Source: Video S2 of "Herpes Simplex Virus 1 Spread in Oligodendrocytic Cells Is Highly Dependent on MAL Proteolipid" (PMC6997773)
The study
The authors use a human oligodendroglioma line (HOG) to ask whether MAL, a myelin and lymphocyte membrane protein, has a part in HSV-1 infection, using imaging, electron microscopy and MAL knockdown.

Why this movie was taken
It is one of the live recordings of infected cells. HOG cells stably express MAL tagged with the red fluorescent protein diHcRed (red, exogenous MAL). They were infected at an MOI of 1 with HSV-1 K26GFP, whose capsid protein VP26 is fused to GFP (green, virus). Both are overlaid on the DIC image (grey) in a single panel. Confocal, 63x objective, z projection, 37°C; images were taken every 15 min overnight, with recording reported to begin about 10 h after infection. There is no printed clock or scale bar.

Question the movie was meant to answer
Where are the viral GFP and MAL signals in the cells and their processes, and how do they change over time?

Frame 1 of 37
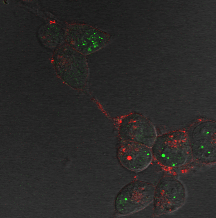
These are human oligodendroglioma (HOG) cells, relatives of the glia that wrap axons in myelin. They carry tagged MAL, a four-pass membrane proteolipid that associates with lipid-rich membranes and, in other cells, moves between the trans-Golgi, endosomes and the plasma membrane. HSV-1 is known to build its capsids in the nucleus, then acquire tegument and its final envelope from cytoplasmic membranes before vesicles carry virions to the surface. VP26-GFP reports this late capsid protein, alone or in particles, and the movie asks whether it comes to share compartments or processes with MAL.

About 10 h after infection, the cells are at different stages, as expected at an MOI of 1, where some cells receive no infectious particle at first. One cell in the upper trio holds many VP26 foci, several cells hold only one or a few, and others show little above background. The foci sit in broad, rounded cell interiors and are probably nuclear, although no nuclear marker confirms this. They may be clusters of capsids at assembly sites, but GFP-tagged VP26 is also known to form bright nuclear aggregates that often contain no capsids (PMC3432071).

MAL outlines the plasma membrane, fills clustered vesicles beside the probable nuclei, likely Golgi or endosomes, and concentrates at cell contacts and along the thin process linking the two groups. Bright VP26 and MAL remain largely separate, and that process carries no obvious VP26, so most cells appear to precede abundant capsid export.

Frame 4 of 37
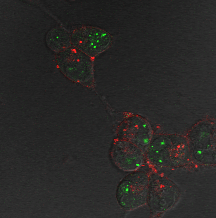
Late capsid protein is building up in more of the infected cells, and over these 45 min it still stays mostly inside the probable nuclei. The upper cell of the left pair goes from no bright VP26 to weak spots and then two clear foci, while its lower neighbour and the lowest cell of the upper trio gain a hazy interior patch, probably VP26 not yet condensed into foci. In the middle cell a round, nucleus-like boundary now encloses the foci and leaves MAL vesicles outside, which strengthens the nuclear reading. Foci change number between images, partly because they drift through focus, so single counts mean little.

MAL vesicles in that cell gather into a compact cluster beside the nucleus, as expected of Golgi or recycling endosomes. The two lowest cells close up against their neighbours, and MAL-rich membrane that lay across the gap now lines the contact. The connecting process carries less visible MAL, through transport or a focus shift, and still no clear VP26.

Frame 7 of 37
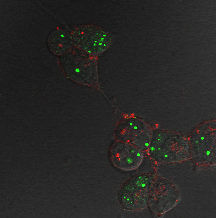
Infected nuclei are now concentrating late capsid protein into compact sites. In the lowest cell of the upper trio, the hazy VP26 seen earlier gives way to one small focus within 15 min, which is much brighter by now. That supports diffuse VP26 gathering at an assembly site, probably as capsids accumulate there, though drift through focus adds to the brightening. In the lower pair, the left cell gains many foci over a diffuse background, while its partner still shows almost none, so neighbours remain at different stages.

Two bright foci face each other across a cell contact, but each lies on its own side of the membrane, so this is not evidence of transfer. MAL still clusters beside the nuclei. One refinement: at the base of the connecting process, the MAL-rich patch holds faint mixed-signal specks, already hinted at earlier, possibly virus particles in or on that membrane. The process itself shows no clear VP26.

The lower pair has drawn away again, leaving a MAL-rich strand across the reopened gap.

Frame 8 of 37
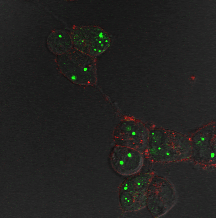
Capsid protein is still collecting at a few nuclear sites, while the nuclei themselves seem to shift or turn inside their cells. In the lower cell of the left pair, both VP26 foci move the same way, as if carried by one nucleus, and the hazier one is now compact, which fits continued condensation, though refocusing could add to it. The upper cell's two neighbouring foci also move together. The lowest cell of the trio now shows two bright foci instead of one, through new assembly, splitting or a second site coming into focus.

The two foci that faced each other across the contact are gone from there, with only diffuse VP26 on the middle cell's side, so their pairing was probably chance.

In the left pair, compact MAL clusters give way to scattered dots or little signal, through vesicle dispersal or rotation out of focus. The MAL strand across the gap has mostly gone, perhaps retracted. A MAL-positive swelling appears on the connecting process, probably membrane cargo, still without clear VP26.

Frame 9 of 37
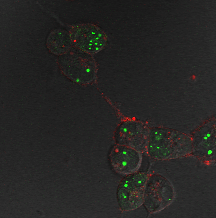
Infected nuclei keep packing late capsid protein into compact sites. In the cell at the edge of the field, the hazy VP26 patch beside one focus is replaced by a second compact focus, probably condensation, although refocusing could look the same. In the lower cell of the left pair, the two foci keep roughly the same spacing while the line joining them turns, which fits a rotating nucleus. The right cell of the lower pair, which held one VP26 focus at the start and only faint specks since, shows a bright spot again, near its edge. The earlier site may have returned to focus, so this need not be its first late gene expression; a particle at the surface is also possible, and one frame cannot decide.

MAL now lines much more of the connecting process, continuous with the rich patch at its base, probably as membrane cargo enters it or it comes into focus. It still carries no clear VP26. In the left cell of the lower pair, faint VP26 specks mix with the MAL vesicles beside the nucleus, a possible hint of virus at cytoplasmic membranes, but the signal is close to background.

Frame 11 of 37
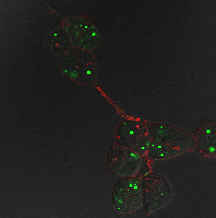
MAL-rich membrane is filling the cell bridges, and VP26 now appears beside it at one contact. Within the last 15 min a thick MAL strand again spans the gap above the lower pair, probably by membrane extension or return into focus. Elongated mixed VP26-MAL specks at its lower end could be virus at a cell contact, though chance overlap is possible. MAL is stronger along the connecting process, whose base again holds mixed specks, but the rest of its shaft carries no clear VP26.

In the left cell of the lower pair, fine VP26 specks now spread beyond the foci, over about a quarter of the cell against almost none at the start. In other cells such specks can be single capsids, in the nucleus or already in the cytoplasm (PMC3432071); here the nuclear edge is not clear enough to choose.

The upper cell of the left pair again shows a VP26 focus at its corner facing the contact, where haze and then a focus lay about an hour ago, so a returning site is likelier than a new one. The spot in the right cell of the lower pair persists and now lies farther inside, favouring an internal site over a surface particle.

Compact foci give way to hazy patches in the lower left-pair cell and lowest trio cell, so my earlier one-way condensation reading was too strong; rotation or refocusing can explain such switches.

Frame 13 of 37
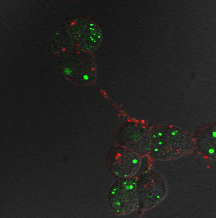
Late capsid protein is now probably reaching MAL-rich membrane at cell contacts, while more of it disperses inside cells. The mixed VP26-MAL specks on the strand above the lower pair persist for 30 min and now extend along its lower end to the top of the contact between those two cells. Fainter ones line the contact between the middle cell and the upper left-pair cell. This persistence makes chance overlap less likely, and it fits virus particles held at the surface or in vesicles below it, though overlap cannot show that MAL carries them. The connecting process stays MAL-rich but breaks up near the trio, with one mixed speck on its shaft that weakens within 15 min.

The left cell of the lower pair gains more foci, and fine VP26 specks now cover about a third of it, the first of them at its outer membrane. The upper left-pair cell loses its compact foci, leaving haze, while its lower neighbour does the reverse; nuclear rotation or refocusing could explain both.

The upper trio cell has rounded up from its earlier teardrop shape, perhaps an early cytopathic change. Its outer process remains faintly visible, with little MAL near the cell, so it has not clearly withdrawn.

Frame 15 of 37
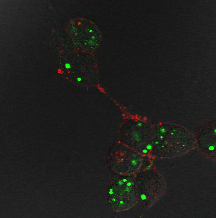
Late capsid protein is spreading through one infected cell and reaching its surface, probably as capsids or virions leave the nucleus. In the left cell of the lower pair, fine VP26 specks cover about a third of the interior, and roughly 40% of its outer MAL-lined edge now carries them, up from about a tenth 30 min ago. The edge of its partner carries none, which argues against a general optical halo.

In the upper left-pair cell, two VP26 foci return at the corner nearest the three-cell junction within 15 min and look larger 15 min later, while the central haze remains. That corner held foci before, so refocusing explains this at least as well as accumulation. The foci abut MAL-rich membrane without merging with it, so they are not evidence of export. In the right cell of the lower pair, the small spot disappears and a much larger focus appears on the opposite side, through nuclear rotation, refocusing or a new site. The small trio cell loses its remaining focus as its outline blurs, probably by leaving focus.

Mixed VP26-MAL specks on the strand above the lower pair have now persisted for about an hour, strengthening the case for virus held at that contact. Those between the middle and upper left-pair cells have largely faded.

MAL again joins the connecting process to the trio, probably as cargo or membrane returns to the gap, but its shaft carries no clear VP26 beyond the base.

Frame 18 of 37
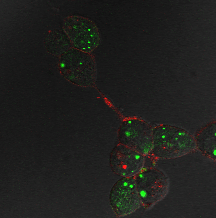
MAL-rich membrane is redistributing along the connecting process, while virus probably remains held at the contact above the lower pair. A MAL swelling beside the trio shifts toward the lower group, by roughly half a cell width in the first 30 min, then lengthens. Bulk movement of membrane cargo could explain this, at a pace well below that of typical motor-driven vesicles, but images 15 min apart cannot prove it is one structure. The shaft carries at most one weak mixed speck.

The strand above the lower pair opens into separate remnants, and mixed VP26-MAL specks stay on both. Their persistence as the strand breaks favours virus on or just beneath that membrane over chance overlap.

In the left cell of the lower pair, dispersed VP26 now covers about half of the cell and still dots its MAL-lined edge, consistent with continuing release from the nucleus.

In the upper left-pair cell, both corner foci give way to haze filling a smooth, rounded area there, separate from the hazy area farther in. The cell may therefore hold two nuclei, or one lobed nucleus, each part with its own VP26. The large focus in the right cell of the lower pair fades, then returns beside a smaller one, which fits rotation or refocusing.

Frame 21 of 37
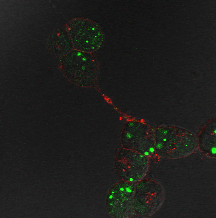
Capsid protein is now on the MAL-positive connecting process, while virus held at the contact above the lower pair has probably left it or moved out of focus. Several mixed VP26-MAL specks appear in the swelling and along the shaft within this interval. They are clear, because equally bright MAL on this shaft carried almost none two hours ago, and they fit virus or capsids in or on that membrane. The swelling no longer advances toward the lower group, which weakens my reading of directed cargo movement.

Mixed specks still marked both sides of the gap above the lower pair 15 min into this interval, then disappeared as the remaining strand broke up, leaving mainly a MAL clump at the three-cell junction. Release, uptake by a neighbour or membrane retraction could each explain the loss, and no transfer is visible. Fine VP26 specks now also dot about a quarter of the upper trio cell's MAL-lined edge, as they already do in the left cell of the lower pair.

In the upper left-pair cell, two compact foci reappear at the junction-facing corner while foci on its far side blur. These lie in two separate smooth, nucleus-like areas, and the middle cell shows two such areas as well, each with VP26. Two nuclei, or lobes, at different depths explain the opposite switching without rapid assembly and disassembly. The right cell of the lower pair loses its large focus through a hazy stage, then the smaller one, which refocusing also fits.

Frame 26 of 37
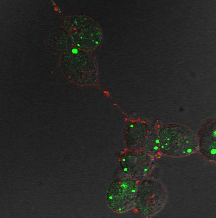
Late capsid protein is spreading further into MAL-bearing processes and along cell surfaces, while one cell shows the first signs of injury. The outer process of the upper trio cell regains MAL over the last 30 min and by now carries it with small VP26 specks, probably virus or capsids in or on that membrane. Clear mixed specks also sit along the connecting shaft for the first 45 min, then fade as its MAL thins, and they persist on the MAL-rich edge at its base. The MAL swelling keeps drifting back toward the trio, arguing against steady transport to the lower group. Dispersed VP26 fills about half or more of the left cell of the lower pair, and the lowest trio cell has more of it than before.

The lower left-pair cell changes within the last 15 min: it rounds up, gains a sharp refractile rim with hazy bodies around it, and its MAL cluster gives way to MAL at its edge. This is probably the onset of blebbing.

In the lowest trio cell, three VP26 foci give way within 15 min to one large focus that persists, through fusion of sites or rotation that stacks them. The middle cell shows many foci, including a large one held for 45 min in its outer nucleus-like area. Bright foci lay there earlier too, so capsid accumulation is possible but refocusing cannot be excluded.

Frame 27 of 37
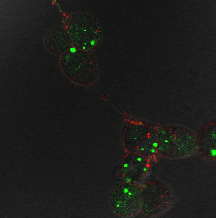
The lower left-pair cell is now probably blebbing: within 15 min rounded bodies protrude from its free side and toward the lower pair, and its interior turns coarse. HSV-1 can disrupt the cytoskeleton and trigger death, though light stress is possible too. At the three-cell junction beside it, the MAL clump spreads into beaded strands, perhaps as the cell's surface deforms and the lower pair pulls away, stretching that membrane. Small mixed VP26-MAL specks reappear at the top of the lower pair's contact, favouring defocus over complete loss earlier.

Virus is probably lodging in MAL-rich membrane where processes leave the other cells. At the base of the connecting process, the MAL patch thickens and holds clearer mixed specks. In the upper trio cell, MAL now runs from the outer process along the cell's flank, with VP26 specks among it. These specks fit virus on or just beneath the membrane, but VP26 cannot distinguish enveloped virions from capsids. The connecting shaft carries less visible MAL and no clear VP26 at this time, so nothing shows passage between groups.

The lowest trio cell keeps its large focus, but the middle cell loses its own within 15 min, probably through rotation or refocusing.

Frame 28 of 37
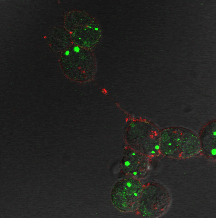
The lower left-pair cell keeps blebbing while its neighbours stay smooth. A rounded body stands off its free side, a bright refractile lobe has formed on the opposite side, and its compact VP26 foci remain, one of them large. The beaded MAL strands beside it shorten as the lower pair moves back toward its neighbours, consistent with relaxed tension.

In the upper trio cell, VP26 fills a rounded, nucleus-like region and forms a row of foci along its upper edge, with VP26-poor cytoplasm beyond and fine specks along the cell's MAL-lined surface. This could be capsid protein at the nuclear rim, although MAL dots beside the row leave a cytoplasmic location possible. The same cell loses its outer process and MAL-rich flank within 15 min; since MAL there has come and gone before, defocus is more likely than retraction.

The lowest trio cell keeps its large focus and regains a second, so rotation explains the earlier merging better than fusion does. In the upper left-pair cell, MAL vesicles gather into a cluster and the two junction-facing foci persist.

MAL returns to the connecting process, with mixed signal in its swelling but no clear VP26 on the rest of the shaft, so export along it is not shown.

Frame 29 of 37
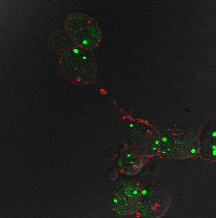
The lower left-pair cell is being injured further. It draws back from the lower pair, reopening the gap, and rounded blebs now stand off its free side, following those of the past half hour. It still holds a few VP26 foci, while MAL vesicles move to its lower edge.

Several other infected cells show large compact VP26 sites, probably through nuclear turning or refocusing as much as new accumulation. In the middle cell, a hazy VP26 patch becomes one bright focus and another appears at the opposite end within 15 min; the cell's two nucleus-like areas lie at those two ends, so separate nuclei, or lobes, can each come into focus. The upper trio cell swaps its row of foci for one large focus near the lowest cell. The row did not last, so a nuclear-rim location stays unconfirmed. In the right cell of the lower pair, a new focus faces one in its neighbour, but nothing shows transfer.

MAL thickens at the base of the connecting process, where mixed VP26-MAL specks persist along the cell edge, fitting virus on or beneath that membrane. A few weak mixed specks are back on the shaft.

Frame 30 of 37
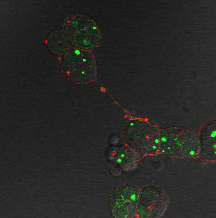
The lower left-pair cell is probably nearing collapse, as blebs crowd its surface while its neighbours stay smooth. Within 15 min its body shrinks, more rounded bodies gather on its free side and lobes bulge from its lower edge. HSV-1 is known to disrupt the cytoskeleton and can trigger death, but light-induced stress could also contribute. The cell keeps a MAL-lined attachment to the three-cell junction, while its MAL vesicles shift to the blebbing side. One VP26 focus there now overlaps MAL, perhaps virus at a membrane, or simply two structures stacked as the cell collapses.

Elsewhere, VP26 foci mostly persist. The upper trio cell's large focus turns hazy as a smaller one appears across the cell, and the right cell of the lower pair loses its contact-facing focus, both probably through rotation or refocusing.

MAL thickens further at the base of the connecting process, where mixed specks remain. The MAL swelling again shows a mixed core, as it has at intervals for almost three hours, which fits virus or capsids held in it. The shaft carries only weak mixed specks and shows no passage.

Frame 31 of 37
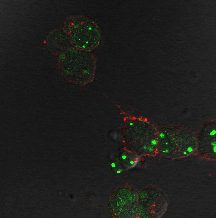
The injured lower left-pair cell is probably contracting, with its contents rearranged within 15 min. A small rounded body remains, bright at the side facing its neighbours, and bulging lobes are still attached on its free side, while one bleb lies farther off. Four compact VP26 foci now lie in the cell, two of them in those lobes. Capsid sites have probably been pushed or turned into the bulges as the cell contracts, since so many new sites are unlikely to form this fast. MAL moves to the side facing its neighbours, with MAL-bearing fragments just outside, and the earlier VP26-MAL overlap is gone, so it was probably chance stacking.

The lowest trio cell loses all three bright foci while the nearby process and its swelling disappear. This joint loss favours a focal shift over disassembly or process retraction. The left cell of the lower pair also loses its compact focus, leaving dispersed VP26 over about 60% of the cell and along its MAL-lined edge.

MAL and mixed specks persist at the process base, without evidence of passage.

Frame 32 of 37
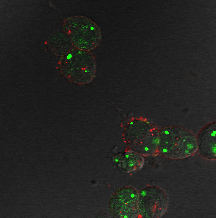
The injured lower left-pair cell is still blebbing and reshaping. It becomes more granular within 15 min, with small lobes and fragments on its free side, one of which holds a VP26 focus. Capsid material has probably been pushed into the bulge as the cell contracts, while hazier VP26 spreads through the main body. The body keeps a sharp outline and its VP26, so nothing shows the cell has lysed.

The lowest trio cell regains a large VP26 focus and MAL dots, supporting a focal shift rather than disassembly. In the middle cell, two foci sharpen on one side as the far focus blurs. These lie in its two separate nucleus-like areas, so two nuclei, or lobes, at different depths explain the opposite change. The upper left-pair cell's contact-facing focus becomes a hazy ring overlapping the MAL-lined contact, probably defocus, so it is not evidence of transfer.

The upper trio cell's outer process reappears faintly, with little MAL, supporting defocus over retraction. The connecting process also carries little MAL, though MAL and mixed specks remain at its base.

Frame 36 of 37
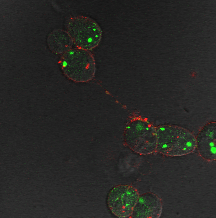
The injured lower left-pair cell has probably lost membrane integrity and died, taking its capsid sites out of view. It first stays granular and blebbing. Within the next 15 min its outline breaks down into a paler, broader body, with diffuse MAL around it and a thin, balloon-like membrane swelling on its free side, while compact VP26 foci persist. VP26 then falls to about a tenth in 15 min and is undetectable after 30 min. This fits swelling and lysis after blebbing, with capsid protein leaking out or dispersing, though detachment out of focus could contribute. Infection or light stress could be the cause, and nothing shows its virus entering neighbours.

The connecting process regains MAL within 15 min and carries mixed VP26-MAL specks for about 45 min, about as clear as those seen on it roughly three hours ago although its MAL is now thinner. From the second image onward they shift little, favouring virus or capsids held in or on that membrane over rapid transport. Mixed specks also persist in the MAL-rich base.

Surviving cells keep large VP26 foci, whose switching still fits rotation or refocusing. The upper trio cell and the left cell of the lower pair keep fine VP26 specks along their MAL-lined surfaces.

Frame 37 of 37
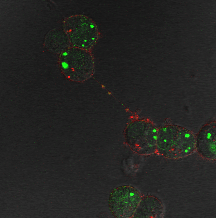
MAL-rich membrane in the connecting process still holds viral material at the end of the recording, now less firmly fixed than my last note suggested. Two mixed VP26-MAL specks lie closer together and nearer the trio, and a VP26-dominated speck sits farther along. Specks may have moved toward the trio, or one stayed while others came into view; 15-min sampling cannot decide, and no entry into a trio cell is seen. The MAL patch at the base holds fewer mixed specks and extends a bead onto the shaft.

The dead cell is a small granular remnant with traces of MAL and no VP26 even though its outline is sharper again, favouring lysis with loss of capsid protein over a focal shift.

The upper left-pair cell shows two foci against the middle cell, but they stay on its side, so this is not transfer. Its MAL cluster and other cells' foci also change position, fitting rotation or refocusing, while the lowest trio cell's two large foci persist. Large VP26 foci therefore remain mostly separate from MAL. Overlap lies in processes and at cell edges, including fine specks along the MAL-lined surfaces of the upper trio cell and the left cell of the lower pair.

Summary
HSV-1 gathers late capsid protein VP26 into bright foci, probably nuclear, then more of it disperses through some cells and reaches MAL-lined membrane. At the start (about 10 h after infection), one cell held many foci and others few or none. Over the first 2.5 h more cells gained foci, and several kept large ones to the end, about 9 h into recording. Foci often switched between compact and hazy, so accumulation is clearer across hours than between images. In one cell of the lower pair, VP26 outside background spread from about 4% of the cell to half of it by 4.25 h, and from about 3.25 h fine specks dotted its MAL-lined surface.

MAL-rich membrane was repeatedly remodelled at cell contacts and along the process joining the two groups. Mixed VP26-MAL specks lay at the base of that process from the first hour, on a strand between cells from about 2.5 to 4.5 h, and on the shaft mainly at 4.5 to 6 h and after 8 h. They probably mark virus or capsids in or on membrane. One cell began to bleb at 6.25 to 6.5 h and had probably lysed by 8.75 h, while its neighbours stayed intact.

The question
The movie answers this partly. VP26 lies mainly in large interior foci, and MAL in the surface, perinuclear vesicles, contacts and processes, so the bright signals stay mostly separate (frames 1, 11, 21, 37). Overlap is in small specks: at the process base (from frame 2, most in frames 29–36), at the contact strand (frames 11–19), on the shaft (frames 19–25 and 33–37), and along cell surfaces (lower-pair left cell from frame 14, upper trio cell mainly from frame 19). Neighbouring cells with little VP26 show none at their surface. The timing fits late virus reaching MAL-rich membrane. VP26 cannot separate enveloped virions from capsids, and the largest foci may be aggregates of tagged protein rather than assembly sites (PMC3432071). Projected overlap cannot show shared compartments, and 15-min sampling cannot establish transport. No transfer between cells was seen, and MAL's function is not tested.

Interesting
1. VP26 foci switch between compact and hazy, sometimes oppositely within one cell (frames 18–21), or turn as a pair (frames 8–9). The middle and upper left-pair cells each show two smooth, nucleus-like areas with their own VP26, so two nuclei or lobes at different depths may explain the opposite switching, and rotation the turning. Confidence is moderate to low, because there is no nuclear marker and focus drifts. A lamin or histone marker with full z-stacks every minute would test it, with uninfected controls.

2. One cell rounds, blebs, pales and loses VP26 (frames 26–37), although some surviving neighbours hold as much or more VP26. In a companion recording, cells with little visible VP26 also break down into MAL-rich debris. Death may not simply follow capsid protein load. Death is likely; its cause is unknown. Membrane-impermeant dye, caspase and necroptosis inhibitors, and illuminated uninfected cells would help, over many cells.

3. A MAL swelling on the process moves toward the lower group (frames 15–18), then back toward the trio (frames 21–30), and shows a mixed core at intervals (frames 19, 23, 28 and 30). It could be a reversible membrane carrier holding virus or a passive bulge moved by tension. Confidence is low, since its identity between images is assumed. Faster imaging, microtubule disruption, and envelope glycoprotein and endosome markers would distinguish these.

